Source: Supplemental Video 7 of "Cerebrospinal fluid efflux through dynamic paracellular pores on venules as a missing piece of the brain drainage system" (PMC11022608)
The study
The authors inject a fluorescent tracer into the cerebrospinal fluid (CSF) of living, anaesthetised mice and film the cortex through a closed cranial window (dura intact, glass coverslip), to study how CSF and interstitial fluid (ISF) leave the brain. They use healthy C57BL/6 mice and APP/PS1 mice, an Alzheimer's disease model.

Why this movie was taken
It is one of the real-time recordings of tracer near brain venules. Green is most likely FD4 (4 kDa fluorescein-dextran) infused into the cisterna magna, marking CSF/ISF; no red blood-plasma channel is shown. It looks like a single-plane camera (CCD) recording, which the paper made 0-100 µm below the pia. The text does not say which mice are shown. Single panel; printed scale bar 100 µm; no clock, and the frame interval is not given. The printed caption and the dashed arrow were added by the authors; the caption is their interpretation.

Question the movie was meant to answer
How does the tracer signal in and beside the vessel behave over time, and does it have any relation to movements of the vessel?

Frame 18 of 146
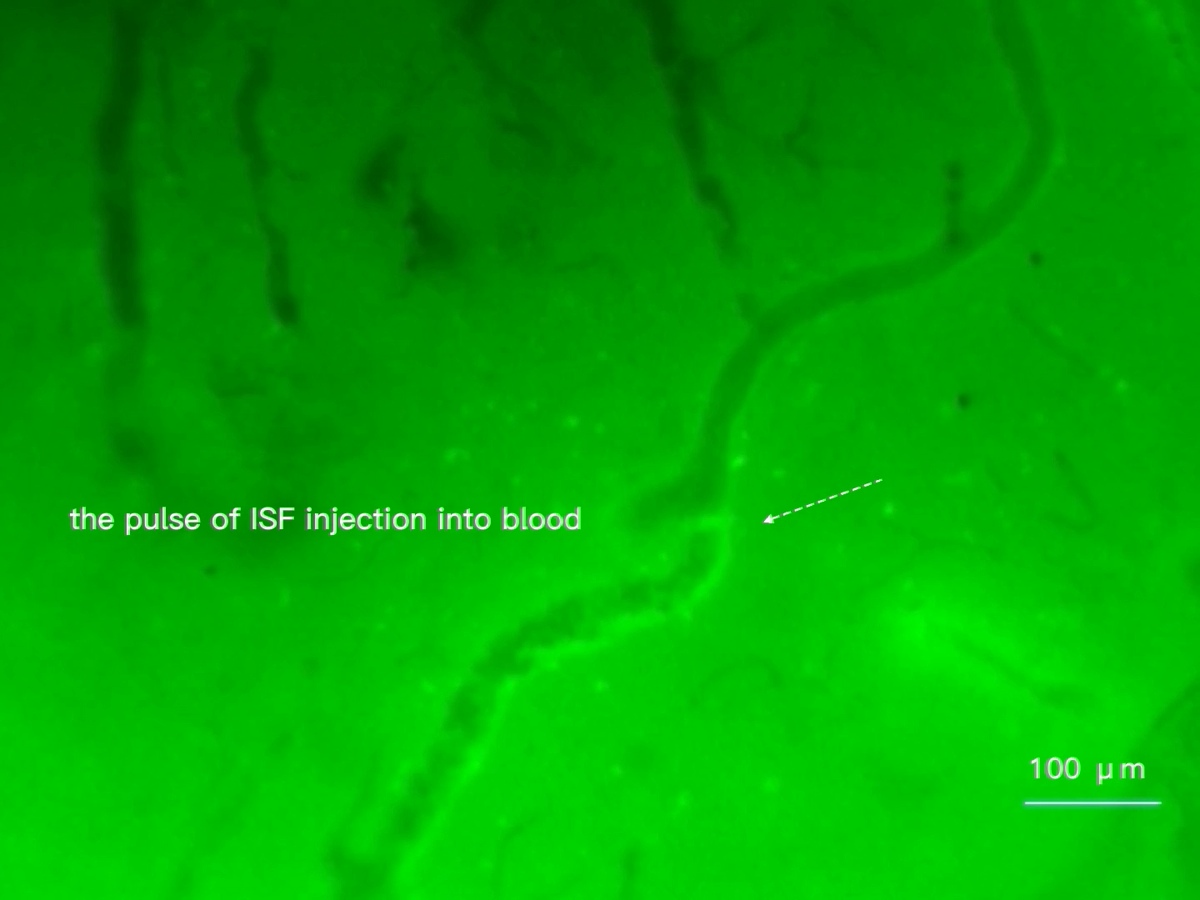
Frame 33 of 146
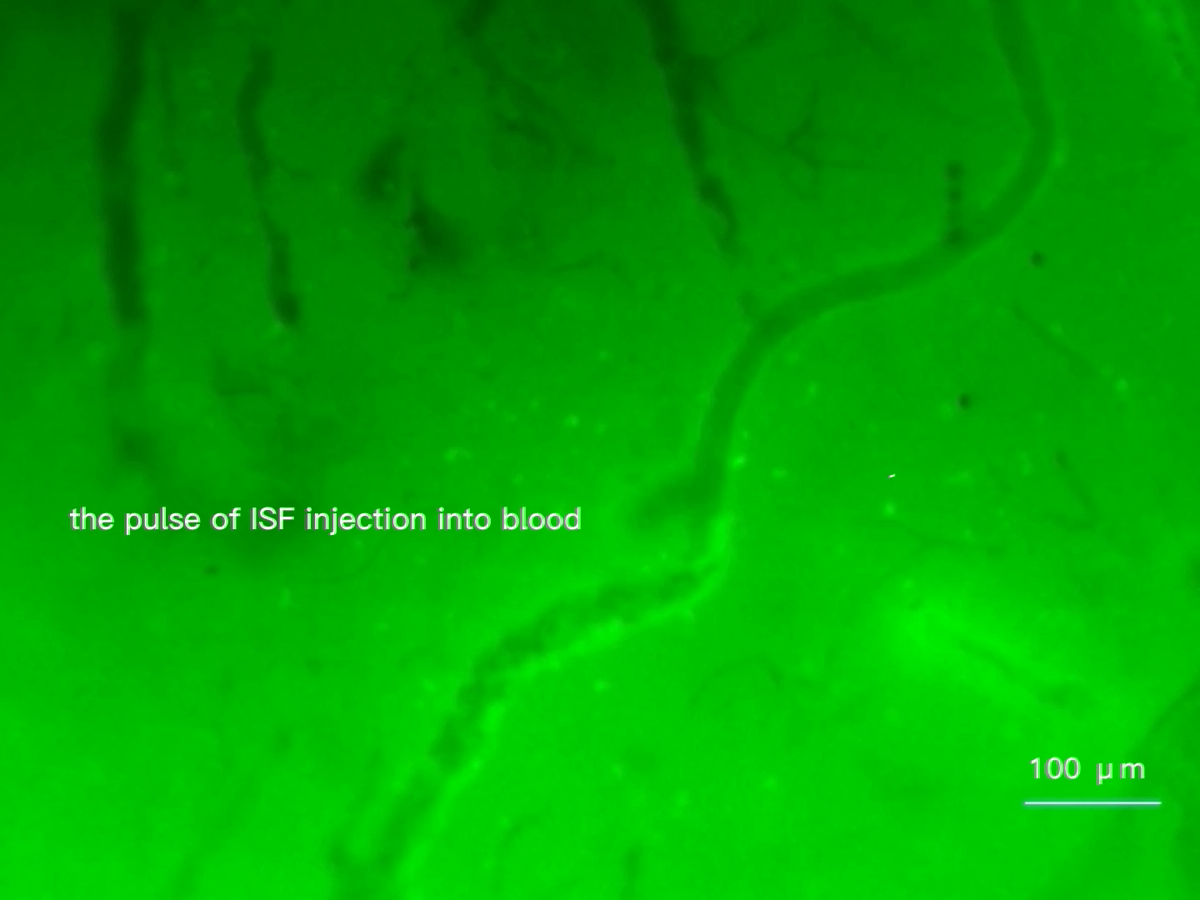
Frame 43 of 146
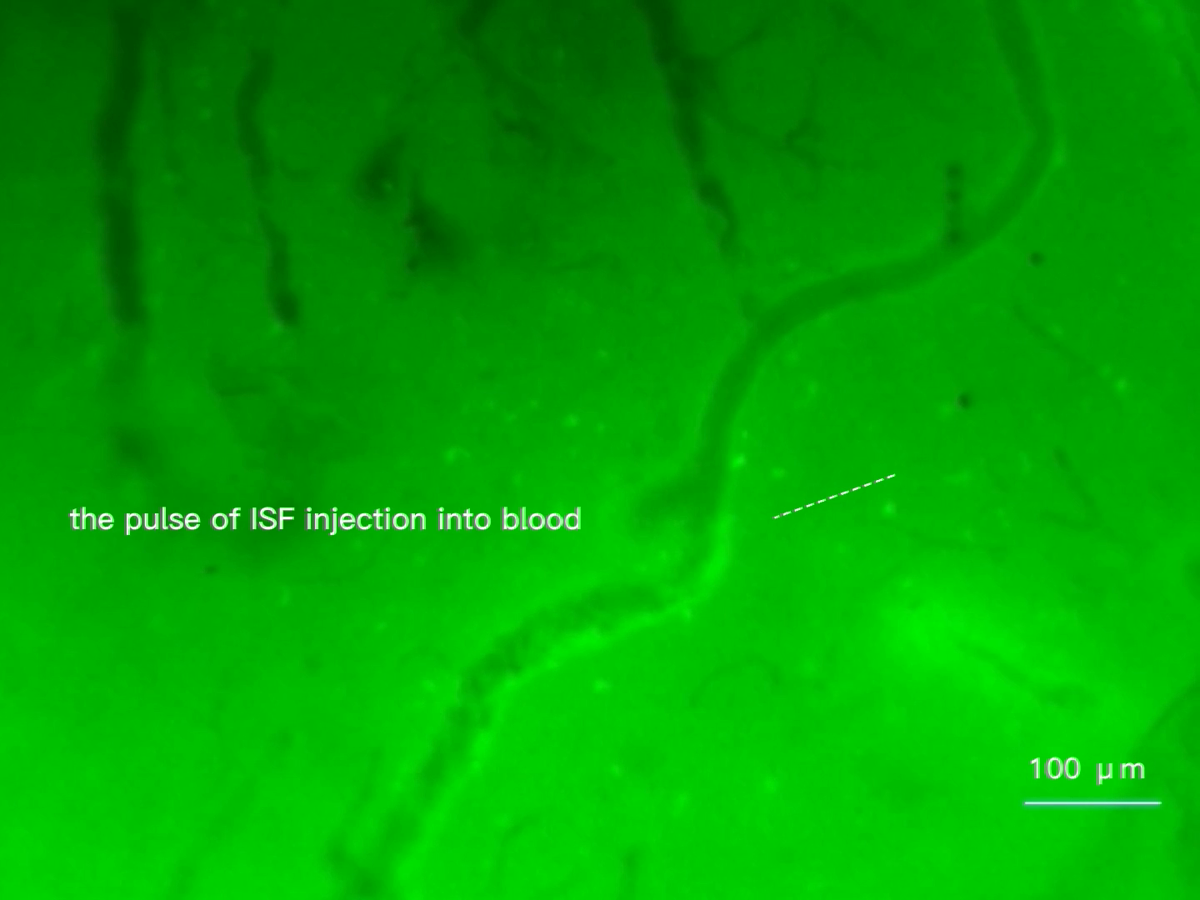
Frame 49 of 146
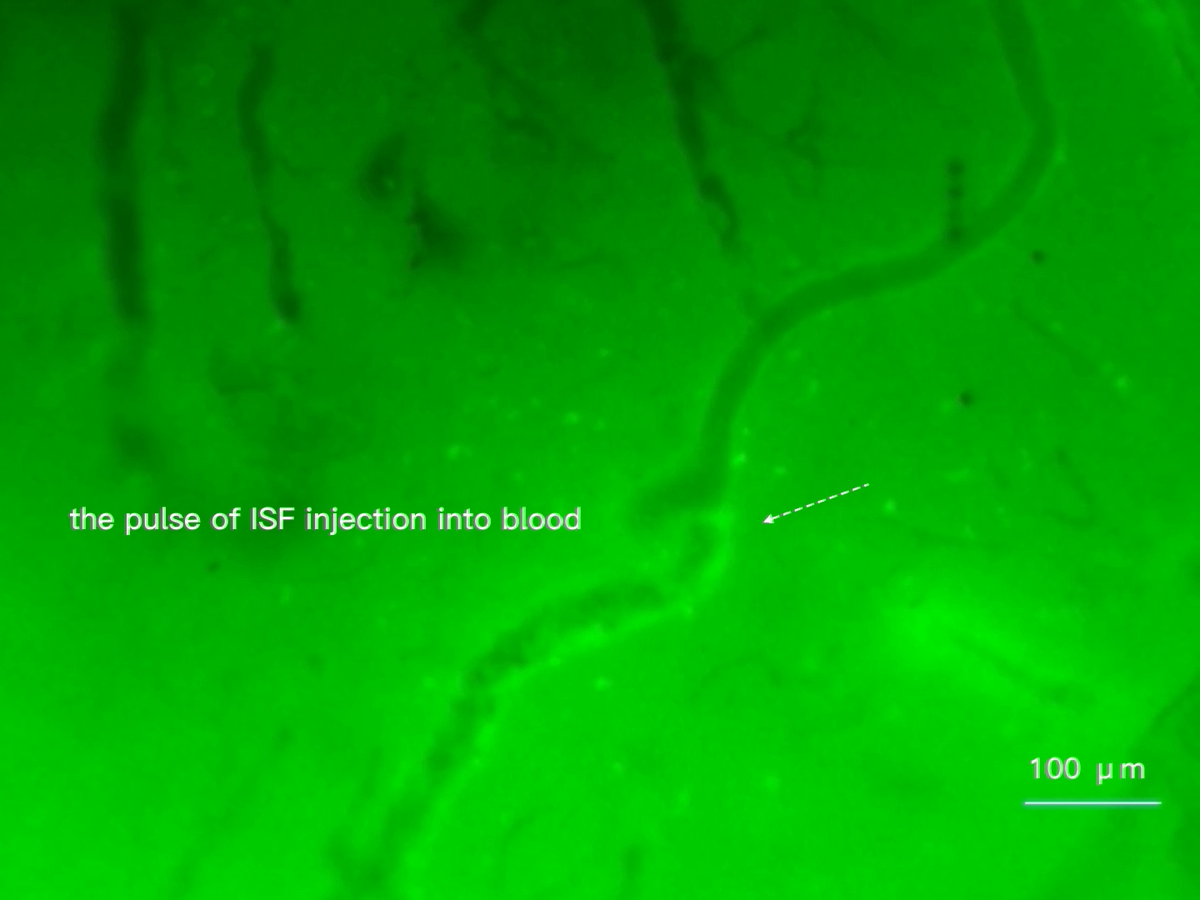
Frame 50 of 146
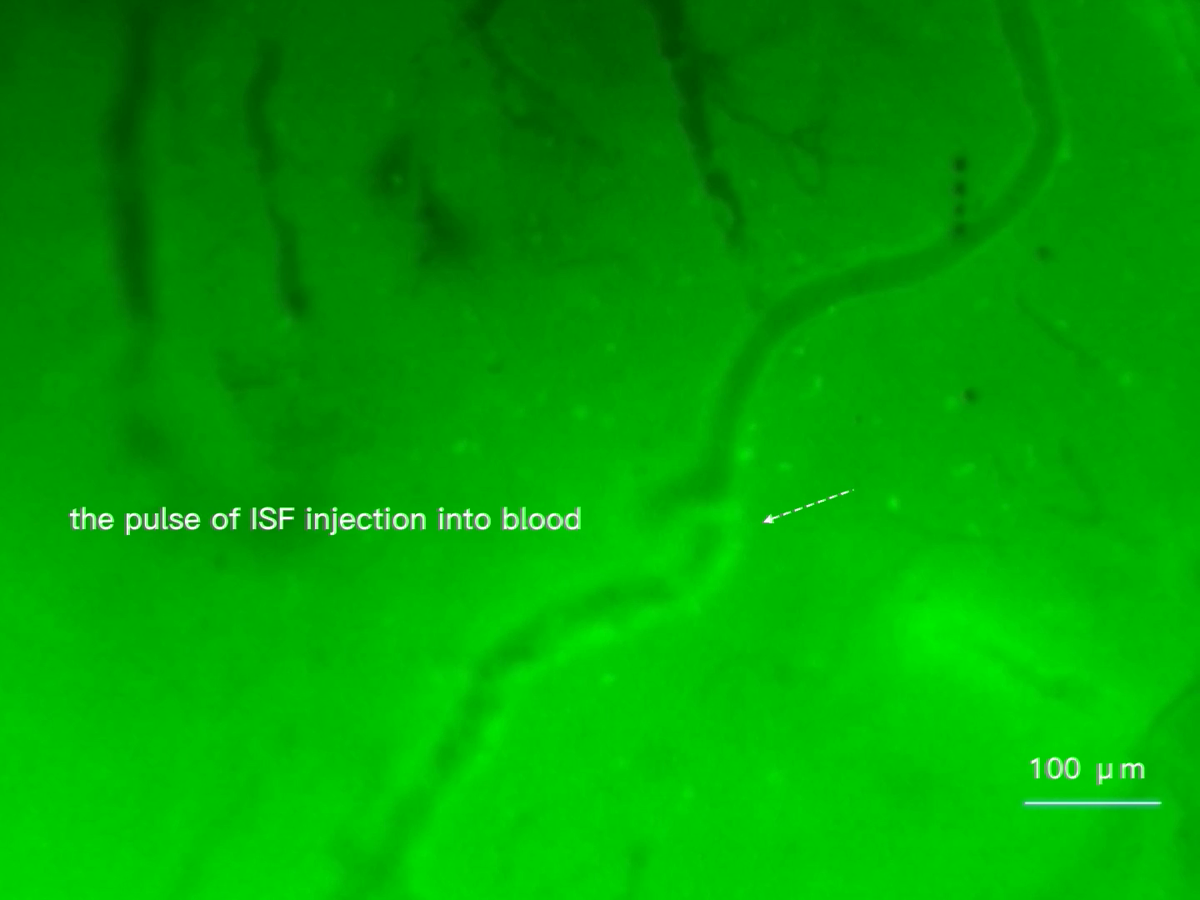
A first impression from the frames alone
Tracer-bright fluid crosses the lumen at one fixed site each time the blood below stops or slips back. Seen: near frames 15-18, 47-49, 75-78, 108-114 and 138-143 a narrow bright streak appears at the same wall site as the lower column halts or reverses. It divides the dark blood before the column withdraws, then is drawn oblique and widens as flow resumes. The intervals are about 28-34 frames. Established: clear fluid and blood can run side by side and alternate with the pulse where aqueous veins join episcleral veins in the eye. Inference: this junction may work in a similar way, with two inflows trading dominance as pressure changes and one of them poor in red cells and rich in tracer. The fixed origin suggests an opening at a set place, either an unseen feeder vessel or a wall inlet. An aqueous-vein-like junction in cortex would be new, but the movie does not show where the fluid comes from.

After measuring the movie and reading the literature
Bright fluid spans a branch when blood stalls
In one small vessel on a mouse brain, a bright, red-cell-poor band spread across the vessel's mouth in all five moments when the blood below it slowed, stopped or slipped back, but the movie cannot show whether the band is ordinary plasma or brain fluid.

The tests that would name the bright fluid cannot be run: no plasma dye, no depth stack, no clock, and tracking of upstream flow failed. What follows concerns one vessel in one movie.

A winding vessel meets a short dark stub on a mouse brain. Above the junction the blood looks dense and steady. Below it, blood is slow and broken into dark clumps with pale gaps. The file holds 41 real exposures, each shown three or four times.

Five times, bright red-cell-poor fluid spreads from the outer wall over the mouth of the lower vessel, fully across in four. All five coincide with slowing of the blood, and no streak occurs without it. Flow reverses in four; the third only slows, and its streak is weakest. Displacement and streak change correlate at -0.74, outside every circular shift, though five cycles is few. Field jerks follow only two stops, so motion is not the cause. Whether the streak comes before the withdrawal cannot be resolved.

A bright line on the outer wall begins as a step at the mouth, and its texture moves and halts with the blood, so it lies at least partly inside the vessel. It persists between streaks. What alternates may be the share of dark blood rather than an injection switching on and off. Vessel width shows no clear pulse, although a test narrowing of 5% is detected; one of two windows leaves a weak hint.

Some measurements go against a tracer-rich streak. In mid-lumen it differs from tissue by only -3 to +10 grey levels, and pale gaps downstream lie slightly below tissue. Only the wall side is clearly brighter. The repeat elsewhere is also weak: in Video 3 a bright mouth accompanies sharp red cells in five of six exposures, but the brightest patch comes without them, and the correlation is not significant. Videos 2, 5 and 6 establish no repeat.

Plasma skimming is the simplest explanation: a slow branch takes mainly the cell-free wall layer, and simulation shows it may take plasma alone. That mechanism is inferred. The bright step at the wall is its main difficulty and would suit a hidden feeder or, less likely, an inlet of brain fluid.

The paper marks this site and says the pulse 'seemed to couple with the vascular pulsation'; the passages read and Figures 1-5 do not show flow reversal. Left as new are the phase with stalled flow and the persistent wall stream. Eye veins show pulsatile clear streams, but centrally. I rate it a new case of a known kind, with about one chance in ten of brain-fluid entry.

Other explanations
1) Hidden feeder of cell-poor plasma at the outer wall (about 23%). FOR: step-like rim, fixed origin. AGAINST: none visible, though a single plane could not exclude one.

2) CSF/ISF inlet through the wall, as the authors propose (about 10%). FOR: fixed origin, bright stream at least partly inside the lumen. AGAINST: rim persists between streaks, mid-lumen streak barely exceeds tissue, no plasma channel, no opening seen; the paper's pores were shown in other vessels. 

3) Optical or overlap effect, such as perivascular tracer or haze seen through red-cell gaps (about 12%). FOR: widefield; gaps near tissue level. AGAINST: rim texture travels and halts with the blood.

4) Motion, focus or repeated frames: rejected as the cause; streaks occur in 3 slowings without a jerk, and before both jerks. 

5) Wall pulsation driving the streak: not supported; no width change beyond about 1 px, with one weak hint in one of two windows.

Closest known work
PMC11022608 (source, opened in passages) is nearest: same movie and site, pulsed entry already claimed and said to couple with vascular pulsation. What is left as new: the streak's phase with slowing or reversal of blood (5 of 5), the wall stream that persists between pulses, no clear width pulsation, and the plasma-skimming reading.

PMC6876656 (opened in passages): human aqueous veins; laminar, pulsatile clear fluid beside blood. Differs: eye, known fluid source, and the clear column centralises, whereas here it hugs the wall. 

PMC10607137 (opened in passages): pulsatile aqueous discharge into episcleral veins. Differs: eye, known canal and valves. 

PMC4552763 (opened in passages): simulated plasma skimming, plasma only into the slow branch at a 6:1 flow ratio in arterioles. Same principle; steady flow, no reversal. 

PMC6941945, PMC10767057, PMC5114676: search openings only.

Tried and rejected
Repeated or looped frames. Motion or focus as cause: jerks at 2 of 5 stops. Chance phase relation: outside all circular shifts in two windows. Purely perivascular rim: texture moves with blood. Width pulsation, with a working positive control: no clear change. Upstream flow direction: tracking failed. Streak before withdrawal: not resolvable. On-off injection: bright width at the mouth is 15-39 px and never zero. Video 3 as a firm repeat: 5 of 6, one counterexample each way, not significant. Videos 2, 5 and 6: no repeat established. Literature searches for retrograde venular streaming in brain returned nothing close.

